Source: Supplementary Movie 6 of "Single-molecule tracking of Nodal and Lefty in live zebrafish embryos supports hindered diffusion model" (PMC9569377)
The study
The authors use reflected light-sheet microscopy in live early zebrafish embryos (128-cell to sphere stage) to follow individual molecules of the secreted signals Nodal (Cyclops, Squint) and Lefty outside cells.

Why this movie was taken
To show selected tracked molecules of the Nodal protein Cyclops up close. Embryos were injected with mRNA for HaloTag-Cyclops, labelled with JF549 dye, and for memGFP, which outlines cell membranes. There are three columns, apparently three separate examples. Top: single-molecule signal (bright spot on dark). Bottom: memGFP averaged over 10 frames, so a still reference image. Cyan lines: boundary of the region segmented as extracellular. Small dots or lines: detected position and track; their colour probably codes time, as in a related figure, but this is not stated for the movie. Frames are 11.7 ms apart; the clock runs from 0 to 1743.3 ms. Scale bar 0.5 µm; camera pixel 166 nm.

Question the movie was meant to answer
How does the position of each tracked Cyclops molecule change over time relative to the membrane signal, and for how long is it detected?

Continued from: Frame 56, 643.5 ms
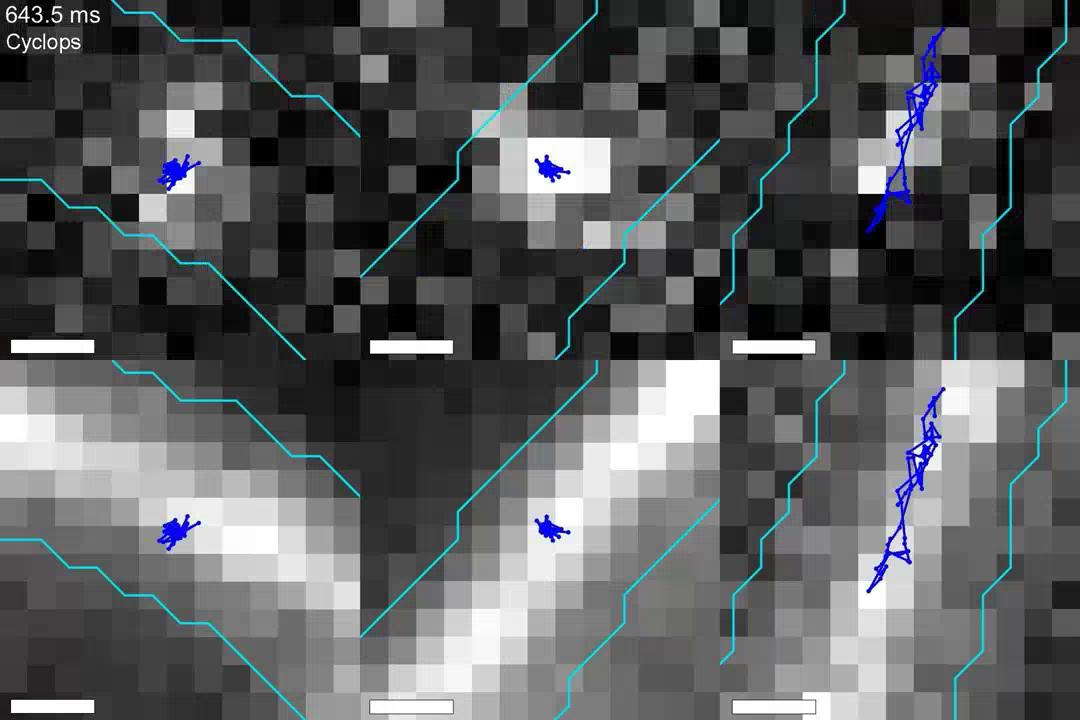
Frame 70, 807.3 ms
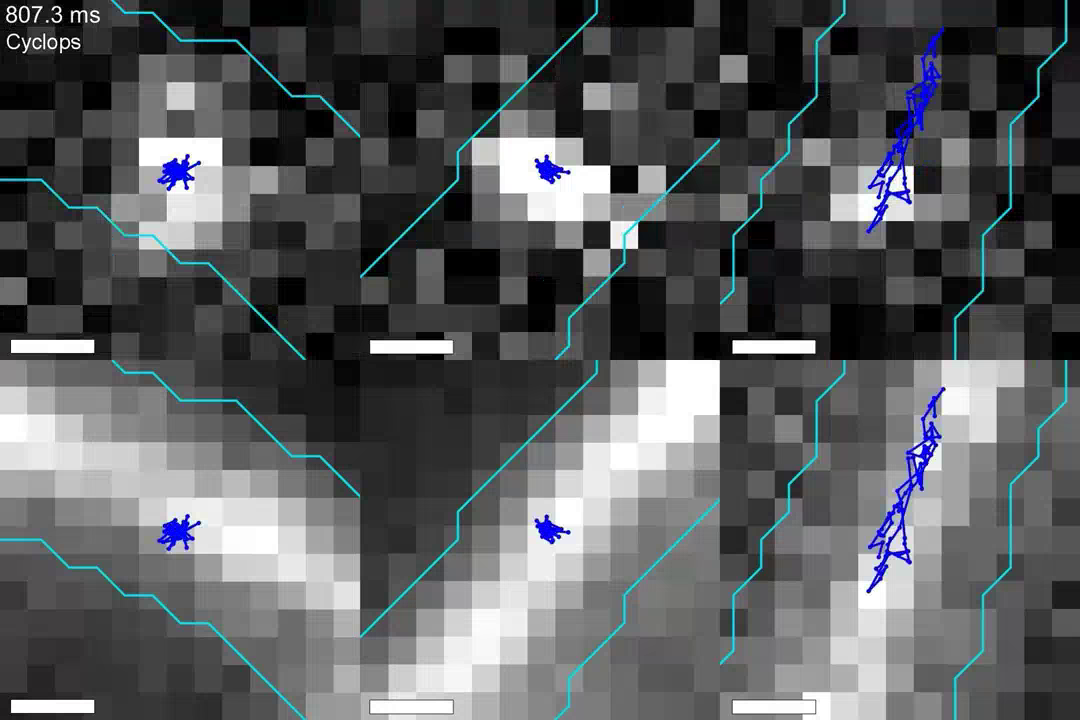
The third Cyclops molecule works its way back along the cell surface toward the stretch it reached in its fast excursion, without covering new length. It lingers midway until about 702 ms, advances roughly 0.15 µm by 714 ms with a slight sideways offset, stays there to about 737 ms, slips back about 0.1 µm by 760 ms, and then moves roughly 0.25 µm forward by 807 ms, with its JF549 signal following. The small sideways spread may reflect localisation error or real width of the membrane or cleft path. Its total range remains about 1.3 µm, roughly what one-dimensional diffusion at a few tenths of a µm²/s would give in 0.8 s. I would therefore qualify my earlier "confined": the path is narrow, but nothing shows a barrier along its length.

The other two molecules remain held, with dwells of at least 807 ms. The first dims from about 737 to 796 ms, most at 760–772 ms, and brightens again at the same site by 807 ms, supporting fluctuation over release. Extra JF549 signal recurs beside the second, perhaps from another labelled ligand or defocus, without displacing its track.

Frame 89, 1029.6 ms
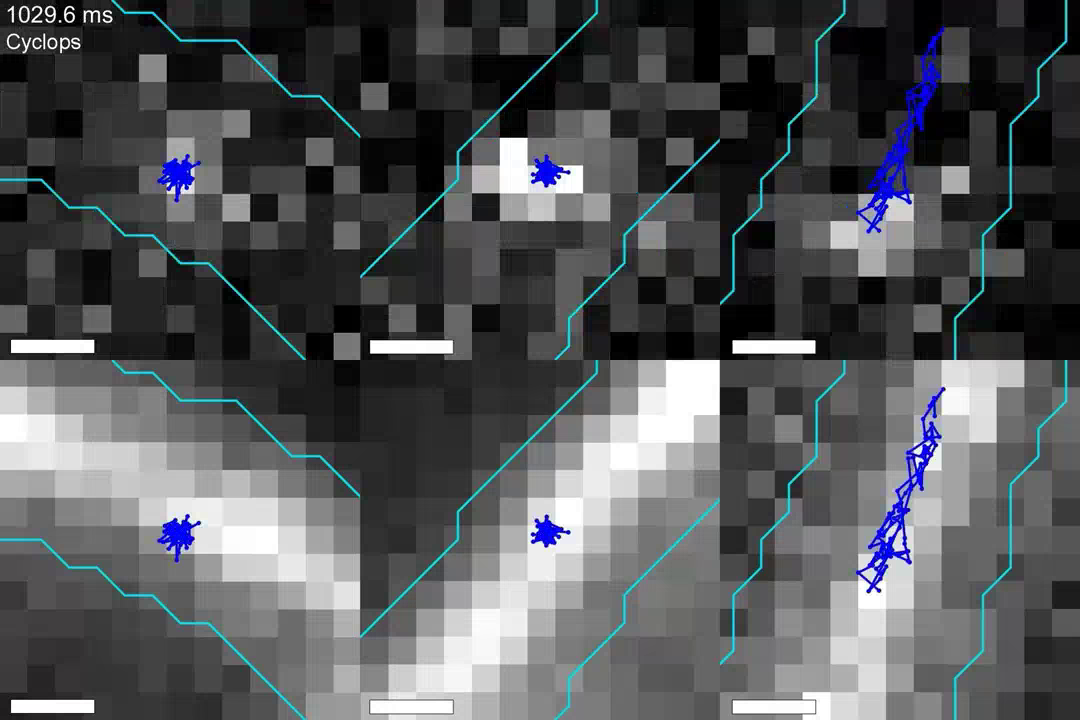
Two Cyclops molecules have now stayed beside the membrane for over a second, while the third keeps diffusing along it. The first molecule's JF549 signal fades around 912 ms, with one position slightly outside the cluster. It brightens at the same site by 959 ms, then is barely visible at 1030 ms. Brief defocus or dye fluctuation fits better than release, because a freed ligand would be unlikely to return to the same spot. The second molecule's extra signal is gone by 842 ms, leaving its track in place. Dwells this long suggest stable complexes, but three selected examples cannot give a typical unbinding rate.

The third molecule turns back by about 912 ms, its signal lying roughly 0.5 µm from the far end of its range, then returns to that end by 1030 ms, reaching a little to one side but hardly beyond. A second turnaround there could hint at a barrier or sticky site, but chance diffusion would also produce it.

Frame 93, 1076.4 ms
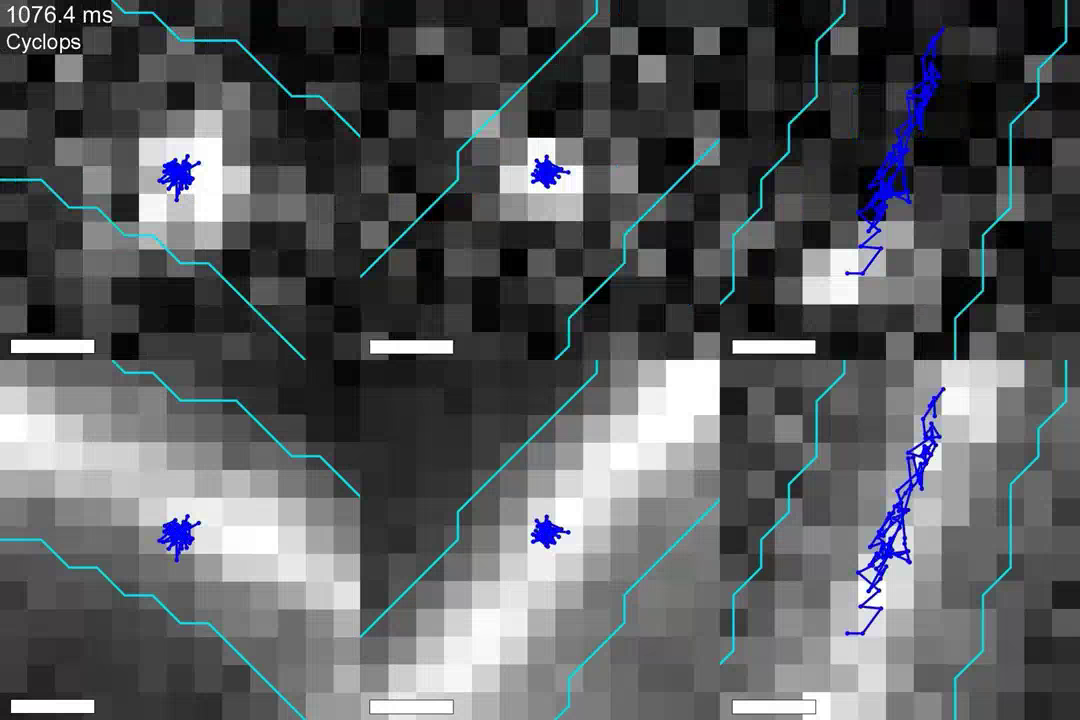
The third Cyclops molecule pushes beyond its earlier turning point, which weakens the hint of a barrier or sticky site there. It advances about 0.3 µm past its 1030 ms position in 47 ms, in uneven steps of roughly 0.1 to 0.2 µm, still along the memGFP band, and its total range grows to about 1.6 µm. Its JF549 signal is almost lost at 1053 ms, then reappears farther along and is bright by 1076 ms, so the track probably follows real ligand movement. The position at the dim moment is less certain, and a swap with another ligand remains possible. The longer path fits slow diffusion along the surface or cleft.

The first two molecules remain held, with dwells of at least 1076 ms. The first, barely visible at 1030 ms, brightens again at the same site, which further supports dye or focus fluctuation over release. Its broader signal by 1076 ms could reflect brighter emission, defocus or a second labelled ligand, but its tracked positions stay within the cluster.

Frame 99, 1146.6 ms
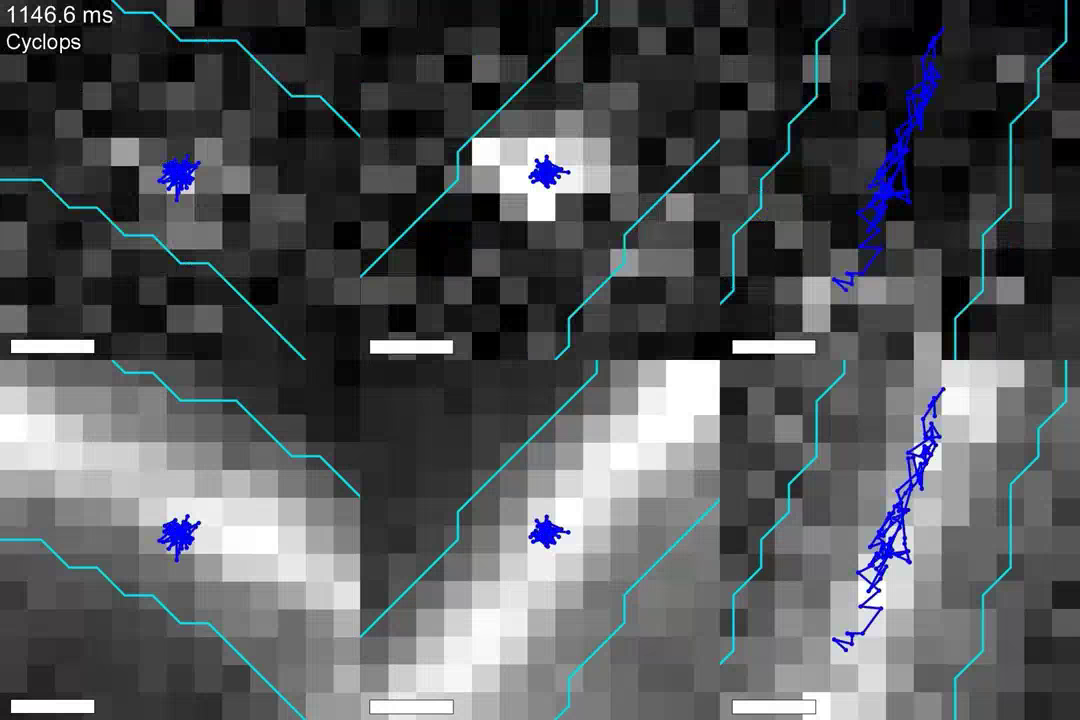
The third Cyclops molecule stops advancing and lingers near the newest end of its path, again slowing after a fast spell. Its few new positions from 1076 to 1147 ms lie within roughly 0.15 µm, on the flank of the memGFP band, and its range barely grows. Brief capture by a receptor complex or matrix component would fit, as would a chance run of short steps. Its JF549 signal is weak throughout, nearly lost at 1112 ms and only briefly clearer at 1123 ms, so the pause is tentative and some positions may be missing.

The second molecule remains held, with a dwell of at least 1147 ms, while extra signal spreads to its flanks again without displacing its track. The first stays at its site, but its signal drops sharply after 1112 ms and is barely visible by 1147 ms. Having recovered from earlier fades, it may be blinking or defocused; bleaching or release cannot yet be excluded.

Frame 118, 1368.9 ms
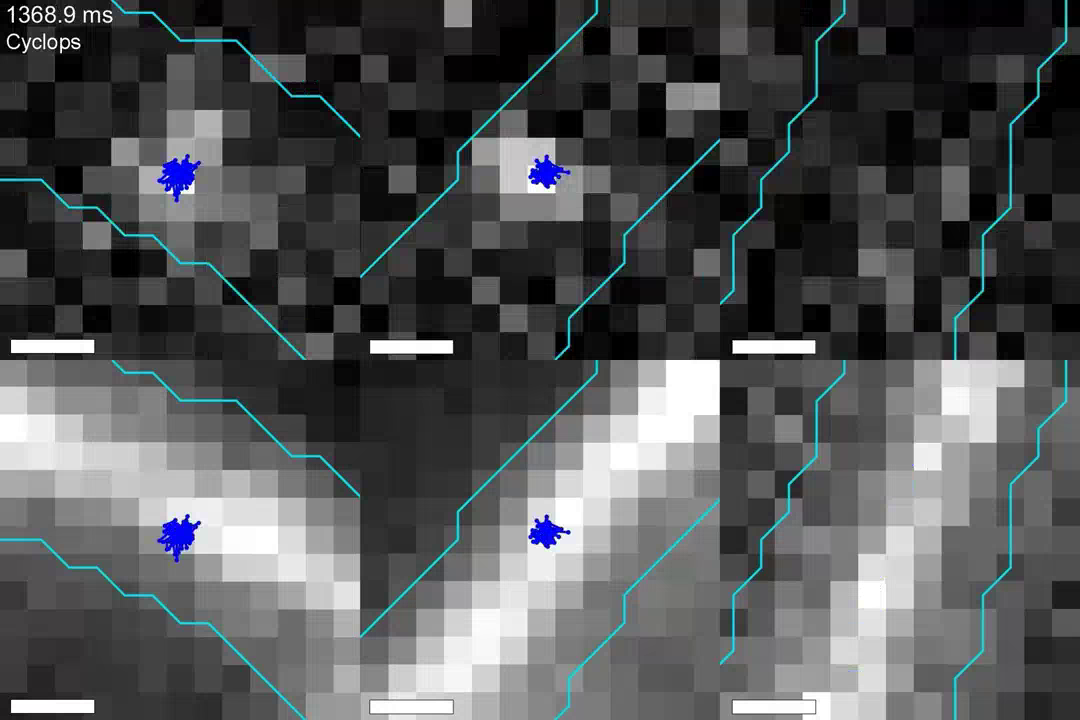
The third Cyclops molecule moves on once more and is then lost. Its track advances another 0.15 µm or so by 1170 ms, so its apparent pause does not last and its total range reaches about 1.8 µm, but the JF549 signal there is dim and these last positions are uncertain. By 1182 ms the track has ended, and no compact JF549 spot persists along its former path through 1369 ms. Its detected lifetime is therefore about 1.17 to 1.18 s, which is not an unbinding time. The dye may have bleached, or the ligand may have been released into fast diffusion, left the thin light sheet, or become too dim to link. The weak signal before the loss could suit any of these, and gives the pause little weight as evidence of capture.

The other two molecules remain held, with dwells of at least 1369 ms. The first brightens at the same site by 1158 ms, arguing against permanent bleaching or release at the earlier fade. From about 1264 ms it flickers, weak in many frames with brief bright ones at the same place. The second's extra JF549 signal shrinks and its spot is dimmer by 1369 ms, but its position holds on the memGFP ridge, so weakening light alone does not mean unbinding.

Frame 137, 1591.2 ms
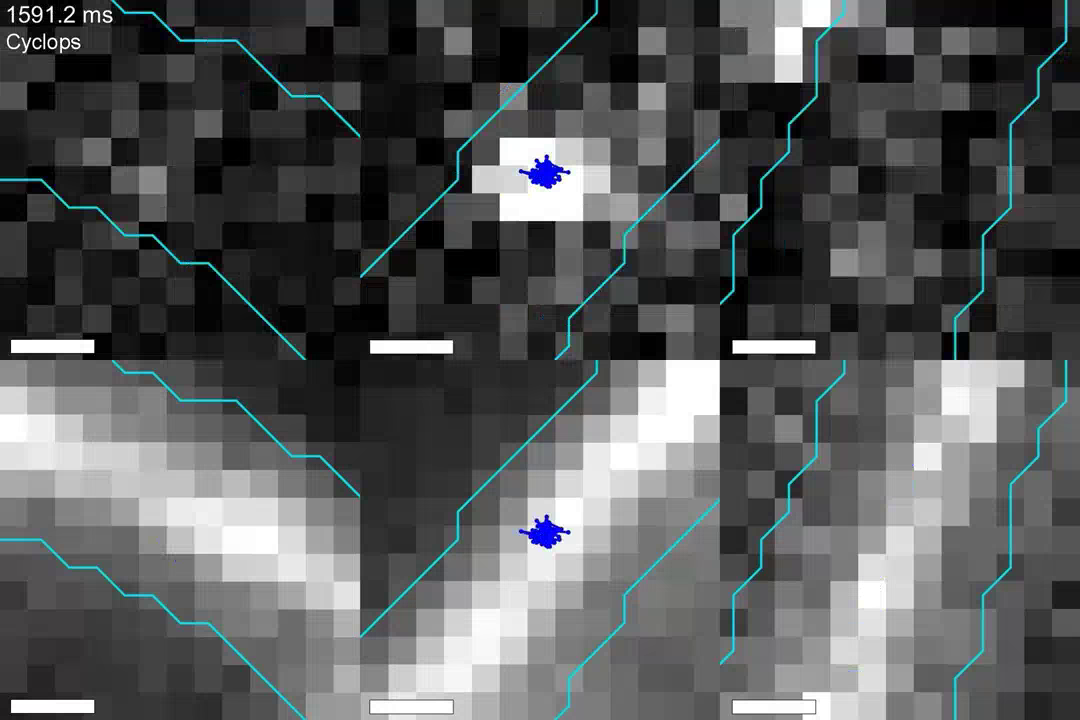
The first Cyclops molecule is lost abruptly after holding its place beside the membrane for about 1.5 s. Its JF549 signal recovers strongly at the same site by 1439 ms and is among its brightest at 1521 ms, so the earlier weakness was not unbinding. One frame later, at 1533 ms, its signal is near background and its track has ended, giving a detected lifetime of about 1.52 to 1.53 s. Such a one-step loss suits bleaching of a single dye, or release into fast diffusion, better than slow drift out of focus. A long dark state also remains possible, and the true binding time could be longer.

The second molecule remains held on the memGFP ridge, now for at least 1591 ms, and it brightens again with only slight widening of its position cluster. In the third example, a dim, diffuse JF549 signal reappears on the lost molecule's former path from about 1.4 s, strongest around 1.46 to 1.57 s. It could be a labelled ligand slightly out of focus, or the same molecule returning; no track is linked to it, so neither can be shown. A separate, brighter untracked particle appears mostly outside the segmented zone and lies roughly 0.3 µm closer to it by 1591 ms. It could be intracellular Cyclops or ligand at another surface; nothing identifies it as the lost molecule.

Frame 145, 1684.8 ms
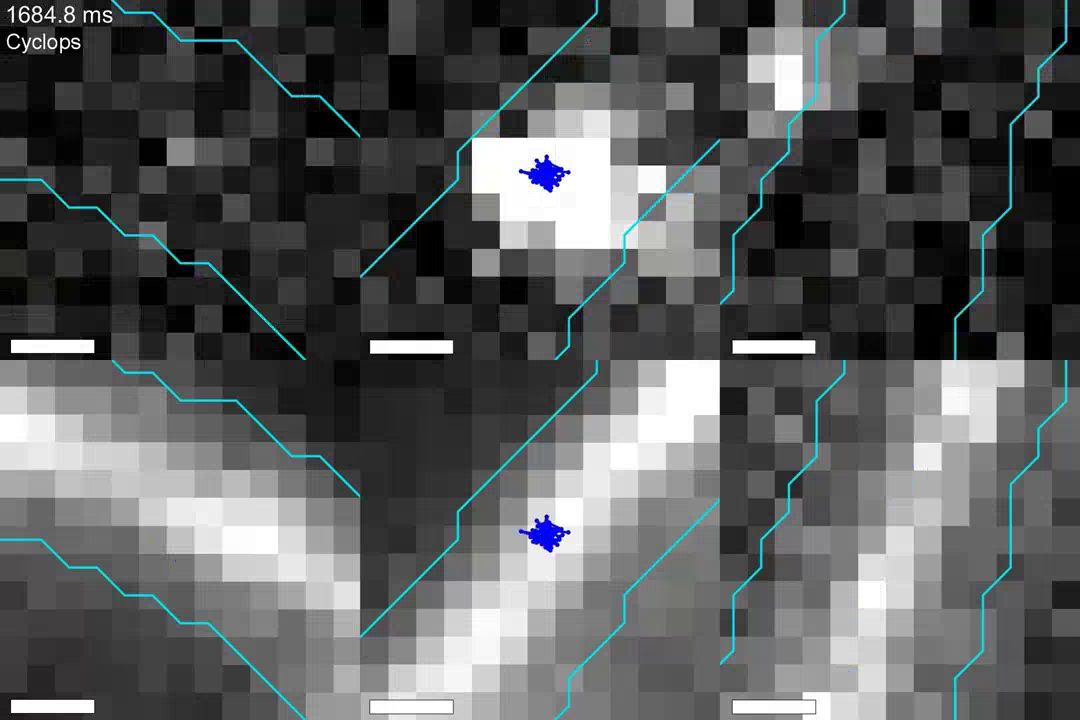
The second Cyclops molecule remains held at the memGFP ridge, with a dwell of at least 1685 ms, while more labelled material gathers on one side of it. From about 1603 ms, extra JF549 signal spreads around it toward the zone's edge. By 1638 ms it includes a distinct bright spot roughly 0.6 µm from the track; it then forms an arm joined to the tracked spot and merges into a broad patch by 1685 ms. This changing, lopsided shape favours a separate mobile particle over simple defocus of the tracked dye. It could be a ligand cluster or a vesicle inside the adjacent cell, since the signal crosses the segmented boundary, but docking is not shown. The tracked cluster barely widens.

The first molecule has not returned, which makes a short blink less likely without separating bleaching from release. In the third example, the dim signal on the lost molecule's former path fades, and the untracked particle brightens, dims and shifts around the zone's edge without clearly settling inside.

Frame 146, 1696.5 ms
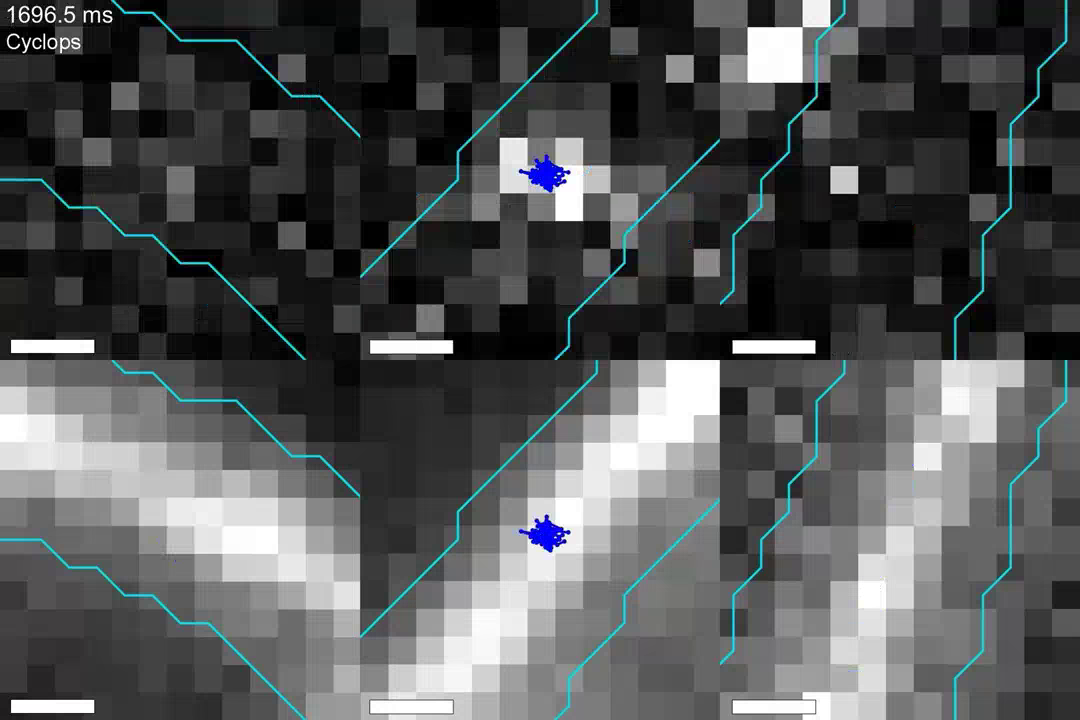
The second Cyclops molecule still holds its place on the memGFP ridge, with a dwell of at least 1696 ms, while nearly all the extra labelled material around it disappears within one 11.7 ms interval. The broad, bright JF549 patch collapses to a small, uneven spot around the track, and the arm crossing the zone's edge is gone. What remains is about as bright as the tracked molecule usually was before the patch gathered, so the visitor has probably left or darkened while the original ligand is still there. I would therefore revise the vesicle idea. A vesicle drifting slowly in cytoplasm should not vanish so quickly, so a small, fast-moving ligand cluster or several passing ligands fits better, although rapid loss of focus remains possible. The visitor did not visibly dock or dislodge the tracked molecule.

The first molecule remains absent. In the third example, the untracked particle becomes compact and bright about one pixel farther outside the segmented zone, so it still shows no sign of entering.

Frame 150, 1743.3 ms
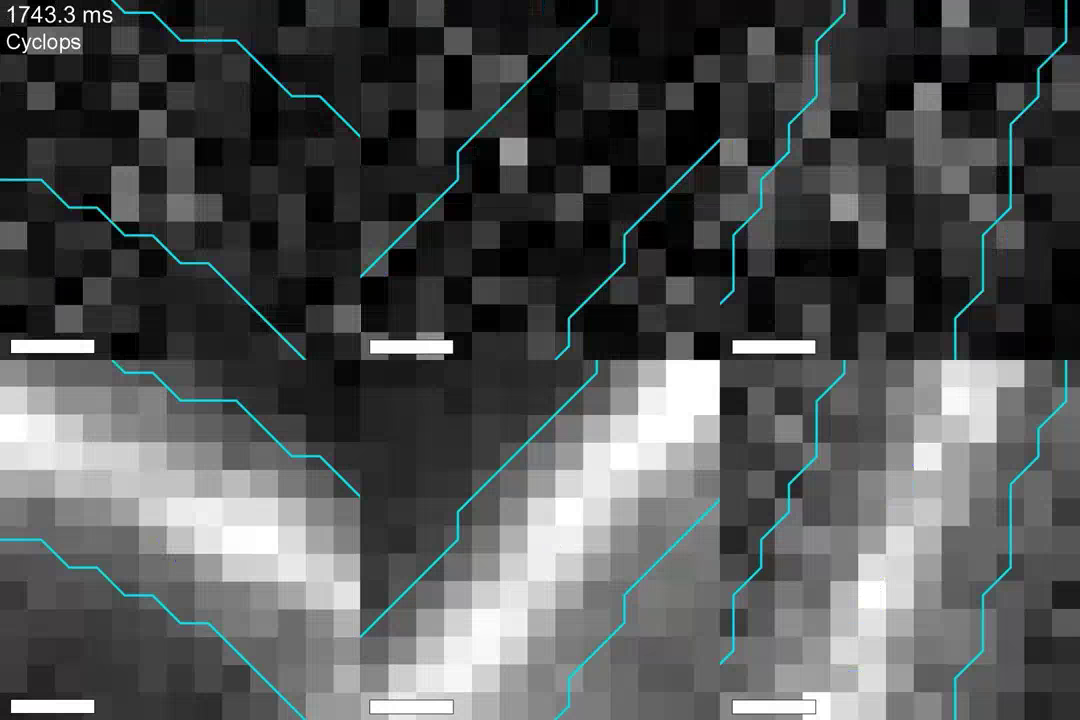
The second Cyclops molecule is lost between 1696 and 1708 ms, giving a detected lifetime of about 1.70 s, and its JF549 signal does not return by 1743 ms. It held its place on the memGFP ridge at its usual brightness until then and vanished within one frame, so bleaching or sudden release into fast diffusion fits better than gradual drift. The remaining 47 ms is too short to exclude a dark state. Because the loss comes just after the surrounding patch collapsed, I can no longer say that the visitor failed to dislodge it; coincidence remains possible.

In the third example, the untracked particle reaches the zone's edge at 1708 ms, then shifts roughly 0.5 µm along the outside of the zone by 1732 ms, dimming and spreading as it nears the limit of the view, until no compact spot remains. That suggests departure, perhaps with defocus, rather than entry into the cleft or one dye bleaching.

All three tracked ligands are now gone. Two stayed local beside membrane and one diffused along it, so both behaviours can last over a second, but these detected lifetimes do not measure unbinding.

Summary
Cyclops is a Nodal ligand that early zebrafish cells secrete into the narrow clefts between them. From other work, free Nodal diffuses at about 60 µm²/s but binds receptors such as Acvr2b [PMC4887204], and Oep-dependent capture limits its range [PMC8266389]. Here, three tracked Cyclops molecules beside memGFP-marked membrane behave in two ways. The first two stay local from 0 ms, within clusters of about 0.25 µm whose scatter, roughly 0.04 µm along each axis, is mostly localisation error. They vanish within single frames at about 1.52–1.53 s and 1.70 s. Free ligand would have left within a few frames, so both are probably bound, to an unknown partner. The third moves back and forth along the membrane band. It covers about 0.4 µm by 105 ms, 1 µm by 386 ms, 1.6 µm by 1076 ms and 1.8 µm by 1170 ms, and is lost by 1182 ms. Its mean squared displacement along the band grows steadily with time, as for diffusion at about 0.4–0.5 µm²/s. That suits a mobile membrane partner, or repeated release and rebinding, rather than transport. All tracked positions remain in the extracellular zone.

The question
The movie answers this clearly for three selected tracks, but only partly for Cyclops in general. Frames from 0 to 1369 ms show one molecule held on the flank of the memGFP ridge and another on it; neither escapes its site. Frames at 386, 643 and 1076 ms show the third ranging along the same band with little sideways spread. Its track is gone by 1182 ms, the first by 1533 ms and the second by 1708 ms. The movie's legend calls each a binding event, so on that reading a bound ligand can still travel. These detected lifetimes are not binding times, because bleaching, dark states, defocus or release could end them. The averaged memGFP image cannot show membrane movement or which cell was contacted.

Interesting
1. The third molecule seems to alternate between lingering and fast movement, which would suggest intermittent binding. However, its fast and slow steps are no more clustered than chance predicts, and one diffusion rate can account for its longest excursion and quietest spell. A single track of about 100 steps would often miss real switching, so confidence is low either way. Test with diffusion-state modelling of many tracks, with and without Oep, receptors or heparan sulfate.

2. Extra JF549 signal recurs beside the second molecule, most strongly at 585 and 1603–1685 ms, before the track ends at about 1.70 s. In the third example, a dim signal also returns to the lost molecule's path at about 1.4–1.6 s. Passing clusters, several ligands or out-of-focus material could explain these. The signals are clear, but their identity and any role in the second molecule's loss are very uncertain. Test with sparse two-colour Cyclops labelling, an endosome marker and a secreted HaloTag control.

3. The first molecule fades repeatedly yet brightens at the same site, for example around 936–959 and 1147–1158 ms, and then disappears in one step. This suggests dye fluctuation or brief defocus in a stable complex, with moderate confidence; a neighbouring ligand could contribute. Test against immobilised JF549, with multi-plane imaging and varied laser power.

